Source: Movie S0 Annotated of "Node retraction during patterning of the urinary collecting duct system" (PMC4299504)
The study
The authors isolate embryonic mouse kidneys, grow them in organ culture for days and film them, to examine how the branched urinary collecting duct system is shaped as it matures.

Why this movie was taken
It is the wide-field view of a kidney isolated at E11.5 from an Lgr5-EGFP-ires-CreERT2 knock-in embryo and grown in low-volume (Sebinger) culture; other movies show it in closer detail. Filming on an in-incubator microscope began after 7 days of culture. The branched tubes are the collecting duct tree, which connects to the ureter; immature nephrons lie mainly in the crowded outer zone (cortex), leaving the inner zone (medulla) relatively empty. It is a single panel: a grey transmitted-light-like image with green, presumably EGFP from the Lgr5 locus; the paper does not interpret the green here. Images were captured every 15 min for 57 h, but the file has 114 frames, so its frame interval and span are unsure. No clock or scale bar is visible. The authors describe added red and blue rings marking places of interest; none is visible in the first or last frame.

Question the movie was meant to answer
Does the layout or shape of the collecting duct tree change during prolonged culture, and if so, where and how?

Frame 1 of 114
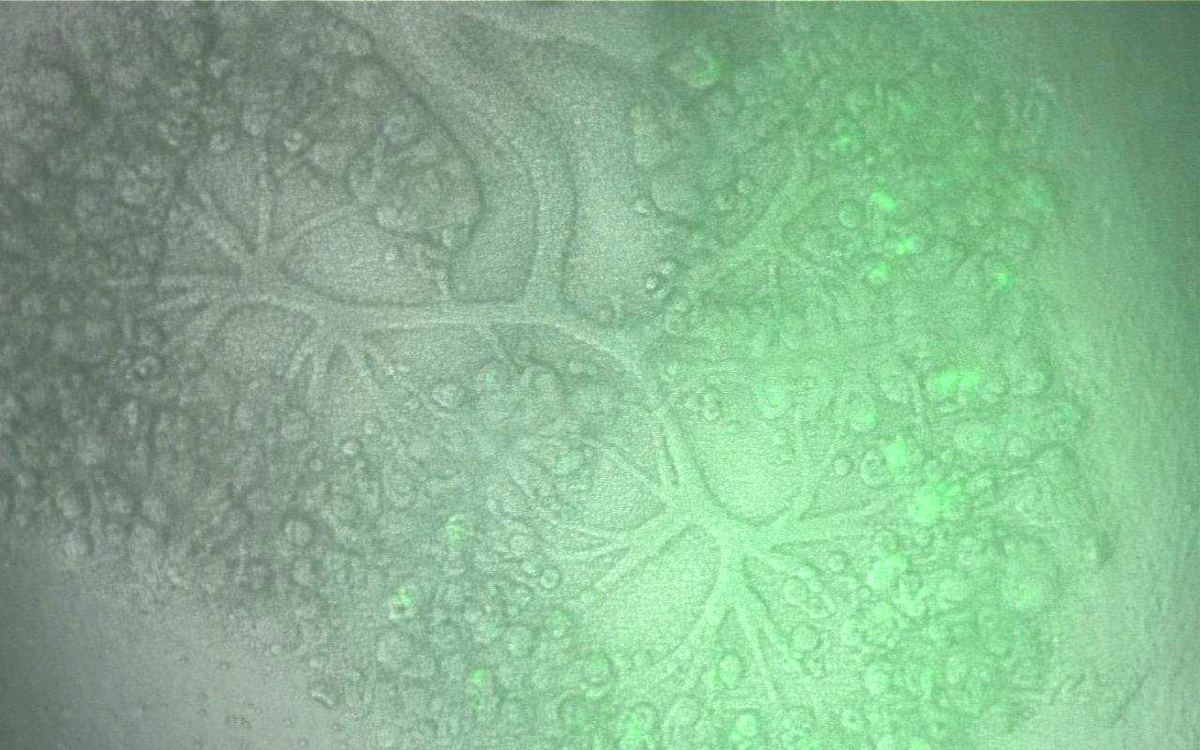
This cultured kidney has built its urine-draining tree and surrounded it with nephrons. The ureteric bud, an epithelial tube, branches repeatedly as mesenchymal GDNF stimulates Ret at its tips; the tips in turn induce neighbouring mesenchyme to condense into nephrons, which join the tree as its collecting ducts. That is known from other work, and after a week in culture most of this early branching should be past.

Here the broad ureter runs into a trunk that splits into two main arms. Each arm ends in nodes from which several slender ducts radiate toward the periphery, rather than forking strictly in twos. Rounded, tightly packed structures, probably immature nephrons with some cysts or debris, crowd the cortex, while the spaces between the inner ducts are fairly empty, a rudimentary medulla. The low-volume culture keeps the organ thin, so the tree lies nearly flat.

EGFP from the Lgr5 locus is strongest in small cortical clusters, plausibly developing nephron segments, since Lgr5 marks distal nephron precursors in other studies. The diffuse glow across one half extends beyond the tissue, so it is probably background.

The test is whether these junctions are fixed once made, or whether ducts lengthen, merge or shift their branch points as the tree matures.

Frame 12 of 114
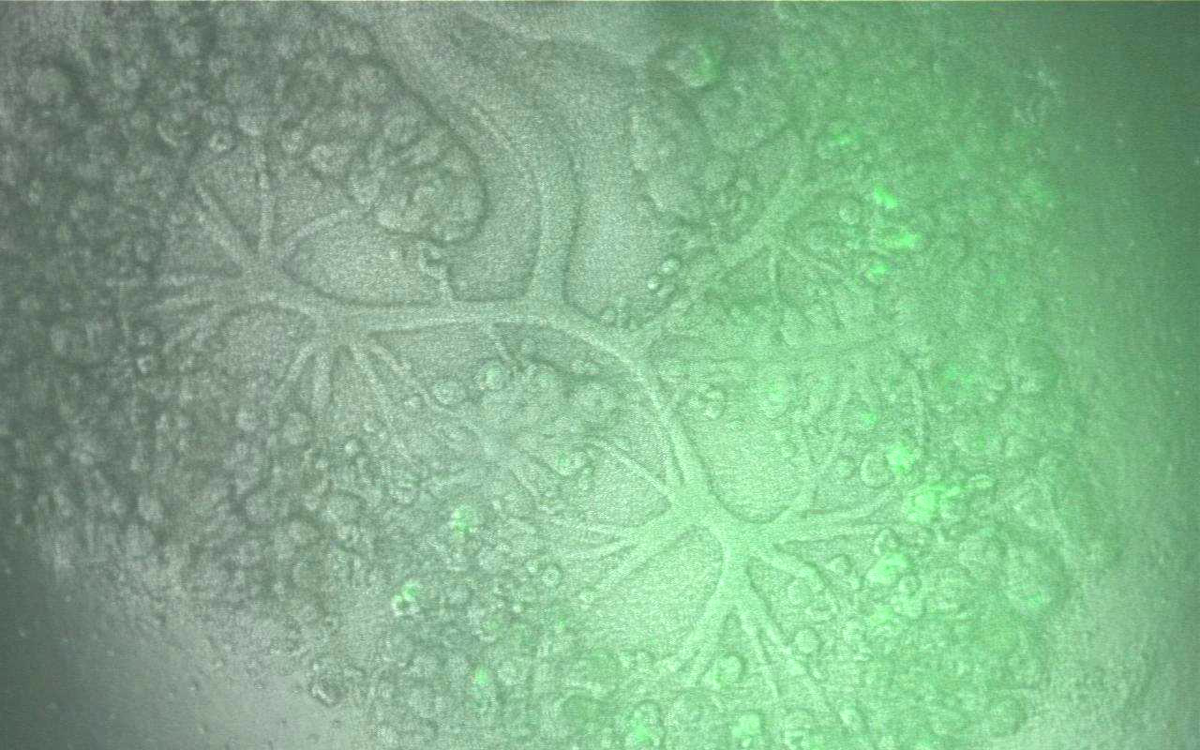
The collecting duct tree holds its layout over this interval: the ureter's fork, the two arms and the radiating nodes keep their relative positions, and no duct visibly merges or splits. The duct epithelium is therefore not branching rapidly at this age, and any remodelling must be slow. The inner ducts stand out more sharply, especially in a smaller side tree off the arm on the EGFP-rich side, but a change in focus or in tissue thickness could explain that as well as growth.

The cortex is less uniform. One Lgr5-EGFP cluster near the outer margin dims gradually until it is almost lost, and a smaller one nearby also fades, while a bright neighbouring cluster deeper in the cortex persists. Overall light loss alone should not spare that neighbour. These cells may be switching off Lgr5 as their nephron segment differentiates, which would fit its transient expression in other studies of nephron development, but cell death or movement out of focus remains possible.

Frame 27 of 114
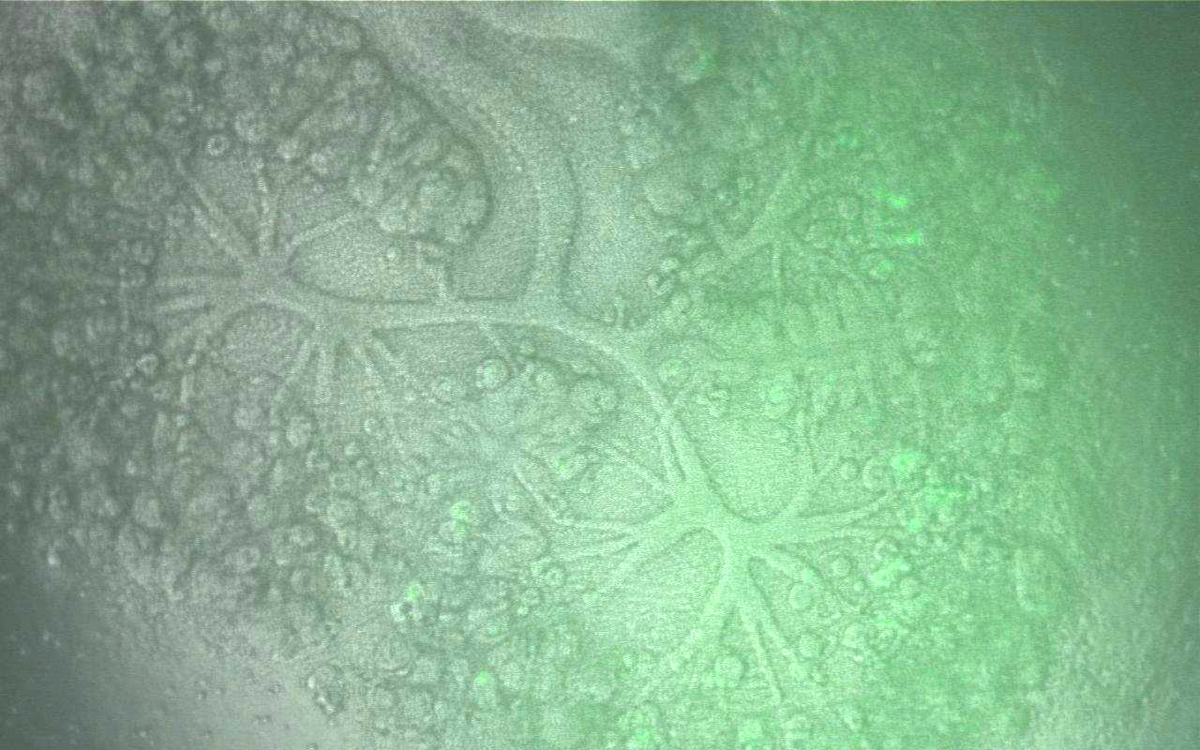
The collecting duct epithelium keeps its overall plan, but one branch point may be starting to move. The ureter's fork and both main arms hold, and each arm still ends in the same radiating nodes. At the ureter-side node, the duct running straight out to the cortex begins to show its own fork. A second, fainter daughter duct appears beside the first, and the crotch between them lies slightly nearer the node than before. Cells of the shared stalk may be passing into the daughters, which would shift a branch point toward the ureter without new branching. The second daughter was probably there already, so clearer focus could exaggerate the change.

The cortex changes more. The large Lgr5-EGFP cluster beyond the lower node shrinks and dims gradually into separate patches, and several fainter clusters nearby almost disappear. The compact cluster beside it and the elongated pair in the side tree stay bright, though slightly weaker. Because the loss is now widespread, photobleaching or tissue decline deserves more weight than I gave it earlier, although its unevenness still fits segments switching off Lgr5 as they differentiate. Small rounded bodies gather around the fading cluster, possibly dying cells or debris, so local cell loss is another possibility.

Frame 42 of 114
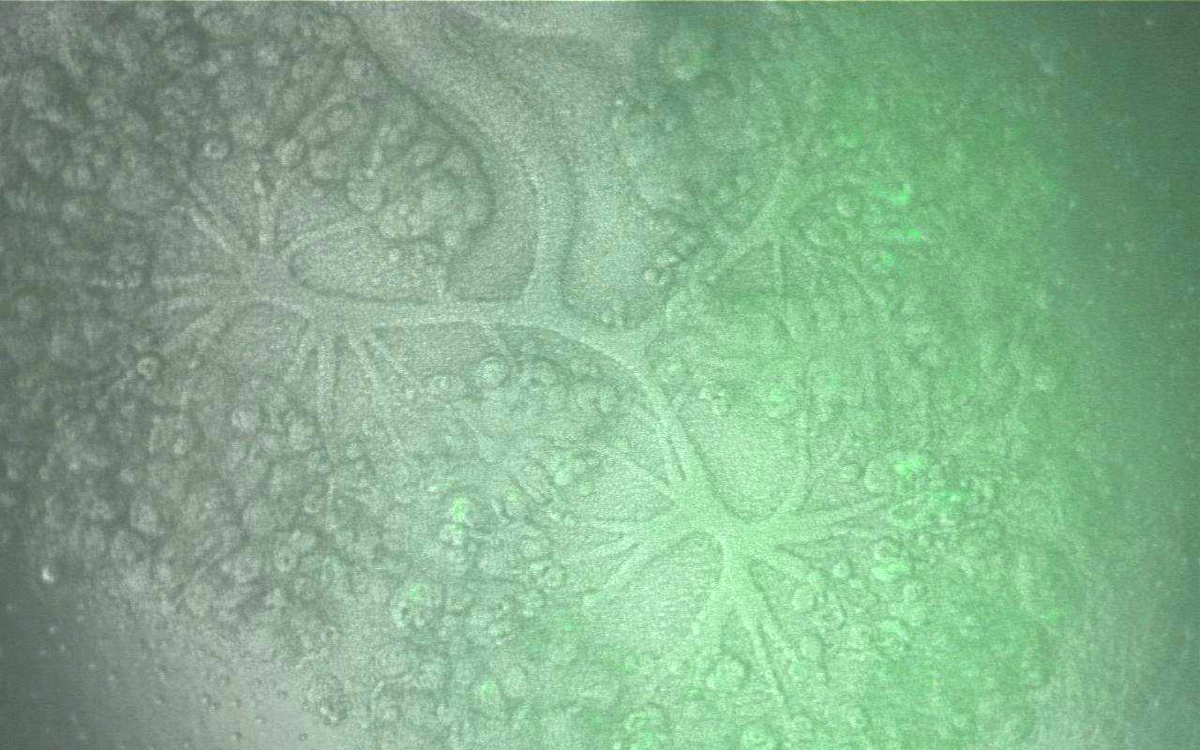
The collecting duct epithelium is remodelling locally at the ureter-side node, while the tree as a whole keeps its plan. The duct running straight out to the cortex is now a clear Y. Its second daughter has become distinct, and the crotch between the daughters has moved closer to the node, leaving a shared stalk roughly a quarter shorter than at the start. The stalk's base stays put, so the branch point seems to be retracting toward the ureter rather than the whole duct shifting. A new bud would instead have to grow out from the duct's side, and none is seen. The stalk's cells may be sorting into the daughters, but single cells are not resolved.

The outward fork at the lower node holds its position, so not every branch point moves. The side tree shows several ducts meeting at one node, probably because it is clearer rather than newly formed.

Lgr5-EGFP keeps fading unevenly. The patchy cluster beyond the lower node weakens further and the elongated pair in the side tree dims, while the compact cluster holds its position and stays bright. The slow loss fits declining expression with persistent EGFP protein, but bleaching or cell loss remains possible. The surrounding rounded structures shift little, so the cortex is not visibly collapsing.

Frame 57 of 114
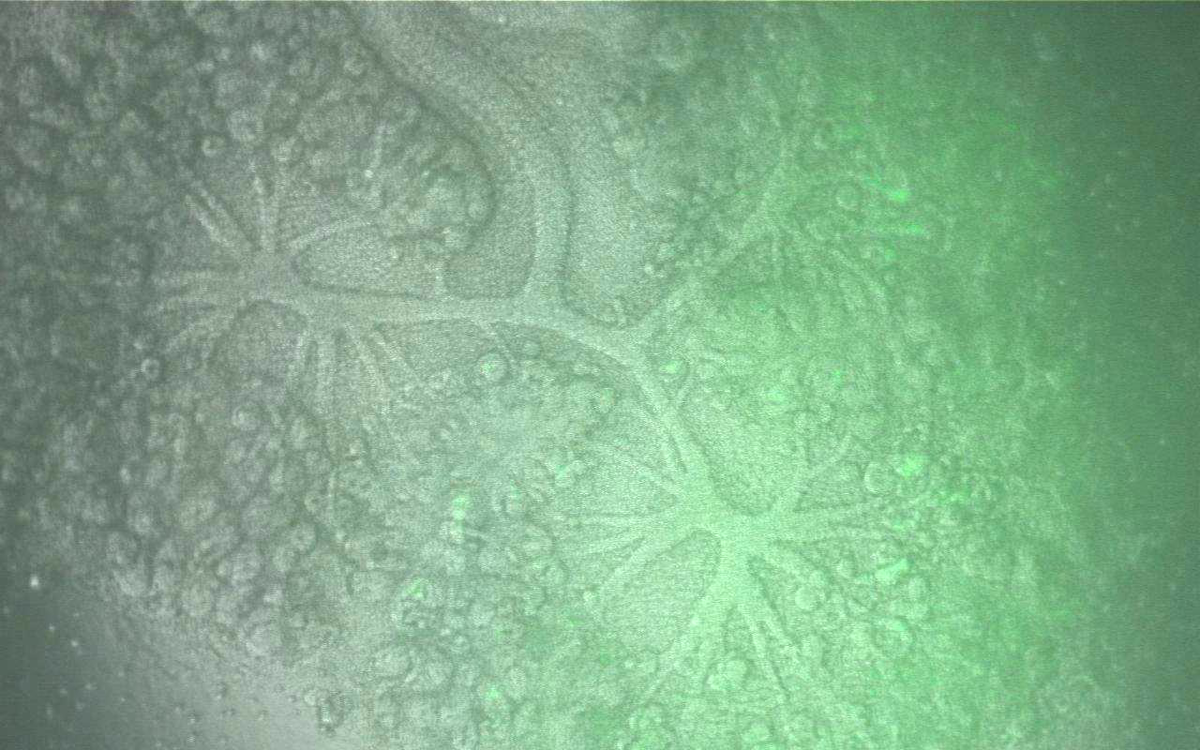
The collecting duct epithelium again keeps its plan. The ureter's fork and both arms persist, and the same ducts still radiate from their nodes. The Y-shaped fork at the ureter-side node stays clear, with both daughters well outlined and the crotch only slightly nearer the node. Any retraction is therefore gradual, with no sudden splitting or joining. At the lower node, the notch between the outward ducts has not advanced, so that branch point is not visibly retracting. The space beside the lower node's outward trunk is outlined more clearly while the side tree blurs, which suggests uneven changes in tissue depth or focus rather than new branching or loss of ducts.

Lgr5-EGFP persists in the compact cluster, a smaller neighbouring patch and the side-tree pair, while the patchy signal beside the compact cluster weakens slightly. This uneven persistence argues against bleaching alone and is compatible with some cells maintaining Lgr5 while others probably switch it off. Stable EGFP could also mask falling expression.

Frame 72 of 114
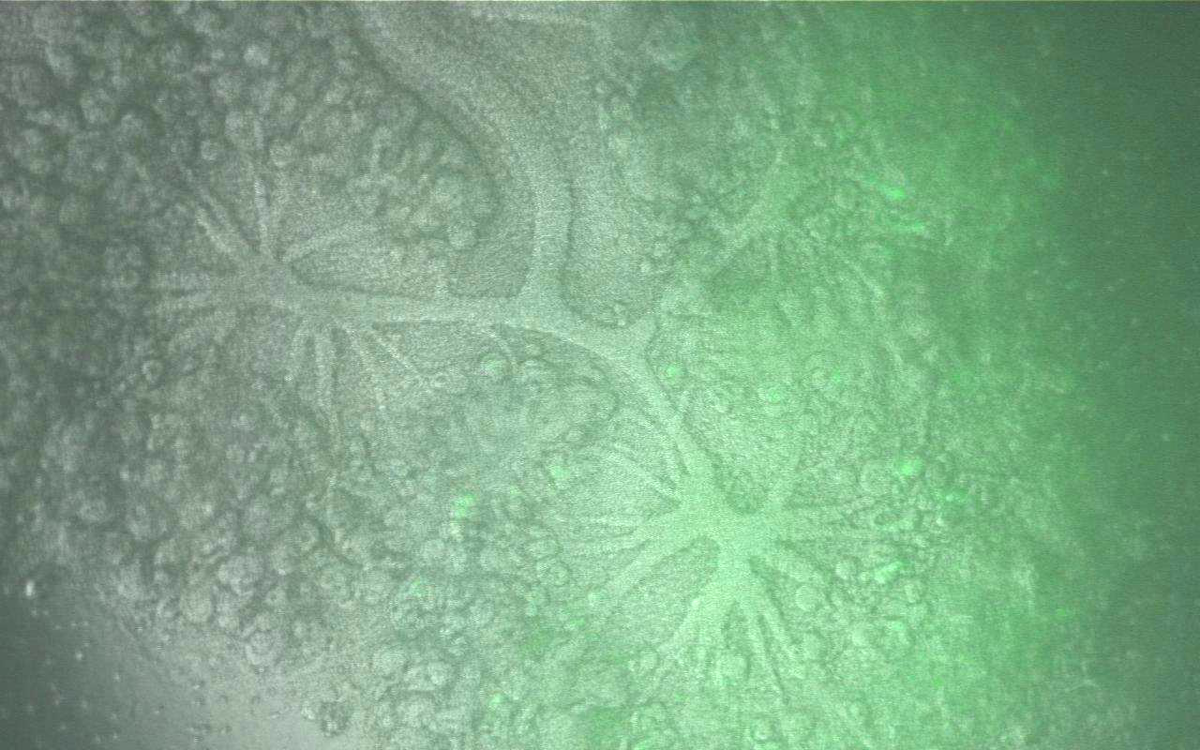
The collecting duct epithelium is remodelling around both nodes, while the ureter's fork and both arms stay in place. At the ureter-side node, the crotch of the Y-shaped outward fork has moved a little closer to the node and its daughters diverge more, so the branch point continues to retract. The arm that drains this node has thickened just beside it, to about a fifth wider than at the start, while the same arm nearer the ureter keeps its width. Focus should not widen only one end, so the duct is probably expanding in girth downstream of the retracting fork.

At the lower node, the space between the incoming arm and the next duct tapers from a broad, rounded end toward a narrower V. The space beside the outward trunk thins toward a slit as that trunk widens into the stroma. Cells leaving shortened stalks could supply the extra girth, though cell growth or flattening could too. I still see no new branches.

Lgr5-EGFP fades slowly but persists in the same cortical clusters, so the cells holding it are not visibly moving while the ducts change. The small rounded bodies beside the brighter patches become less distinct, perhaps through debris clearance or altered depth.

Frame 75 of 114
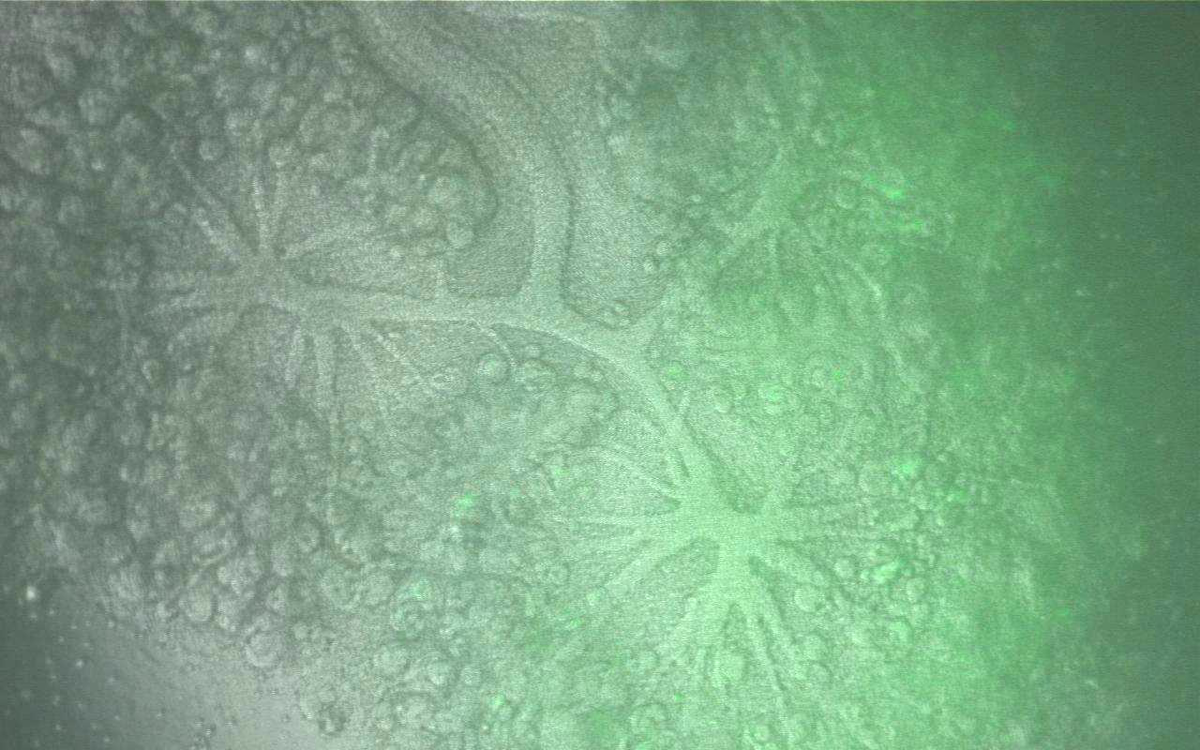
The collecting duct epithelium does not visibly reorganise over this short interval. The ureter's fork, both arms and the radiating ducts keep their positions. At the lower node, the space between the incoming arm and the next duct still narrows to a V. Its inner end may be slightly shallower, but this shift is too small to separate from focus. Slow merging at duct bases therefore remains possible, with no new support.

The ureter-side node gives clearer evidence against change. The rounded space beneath it regains a distinct curved edge, so the stromal gap between those ducts is still open. The lost outline I took as a hint of narrowing in the previous note was probably focus.

The Lgr5-EGFP clusters remain in place. The isolated patch in the cortex between the two nodes looks weaker, but the surrounding nephron-like bodies also change in sharpness, so I cannot infer a fall in Lgr5 expression.

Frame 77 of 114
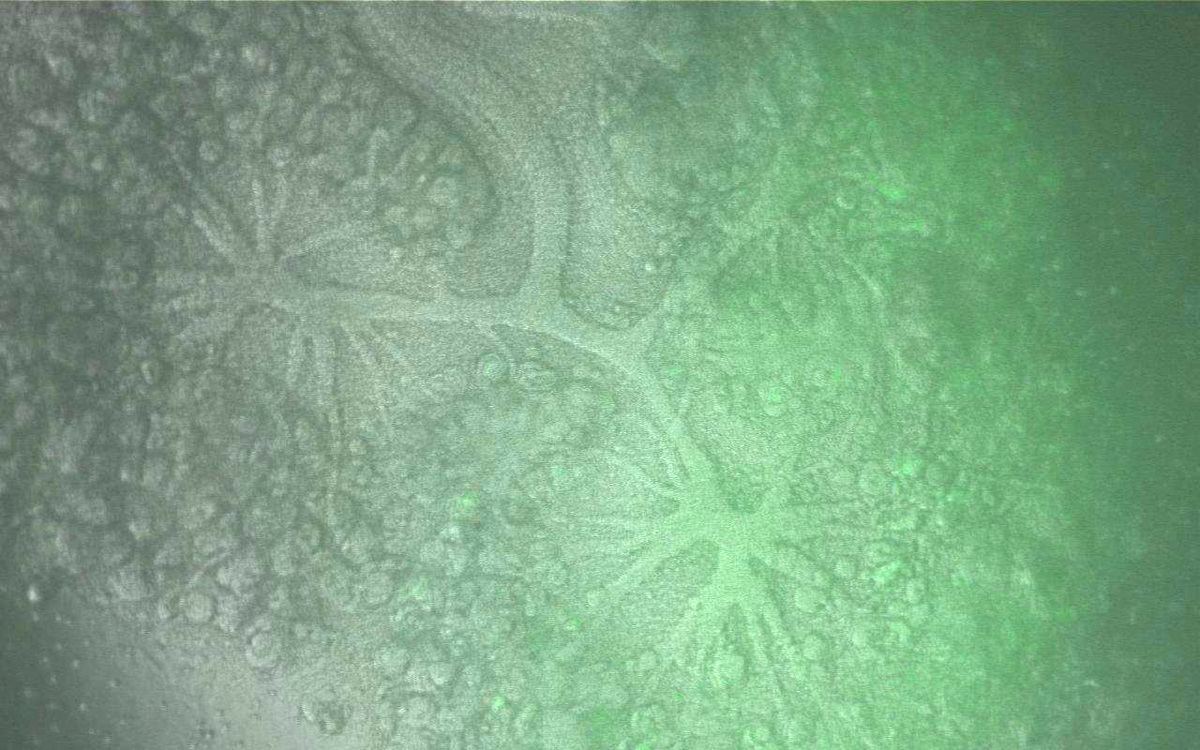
The collecting duct tree does not visibly remodel over these two frames. The ureter's fork, both arms and the ducts radiating from each node keep their positions, as expected if any joining of ducts is slow. At the lower node, the stromal space between the incoming arm and its neighbouring duct loses part of its outline, leaving mainly a dark pocket near the node. This appears only in the latest frame, along with softening of the side tree, so a change in focal depth explains it better than sudden fusion. The narrowing suspected earlier therefore gains no support here.

The Lgr5-EGFP clusters near the side tree and the lower node stay in the same places, with only small differences in brightness. Their cells show no clear migration or loss of reporter, although stable EGFP would hide a recent fall in Lgr5 expression.

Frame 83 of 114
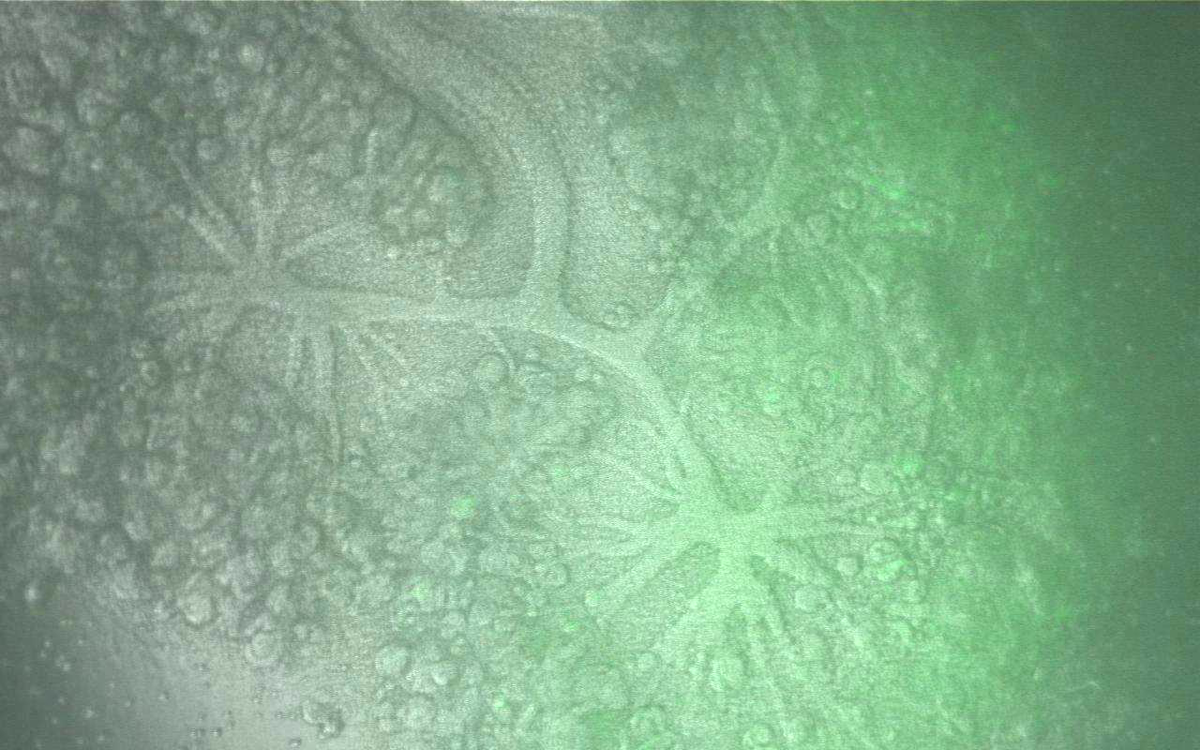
The collecting duct epithelium keeps its layout over these six frames. The ureter's fork, both arms and the ducts radiating from each node stay in place, and no duct visibly joins, splits or extends. The duct linking the side tree to the lower arm near the ureter's fork looks clearer, as do the ducts of the ureter-side node, but their sharpness varies from frame to frame, so focus or tissue depth explains this better than growth.

At the lower node, the stromal wedge beside the outward trunk remains open and distinctly edged, so the ducts on either side have not fused along its length. The pocket beside the incoming arm also persists without a measurable shift of its inner end. Slow merging at duct bases remains possible, but must be judged over a longer span.

The Lgr5-EGFP cells of the side-tree pair and the cluster beside the lower node hold their positions, and their brightness only fluctuates, giving no evidence of further reporter loss.

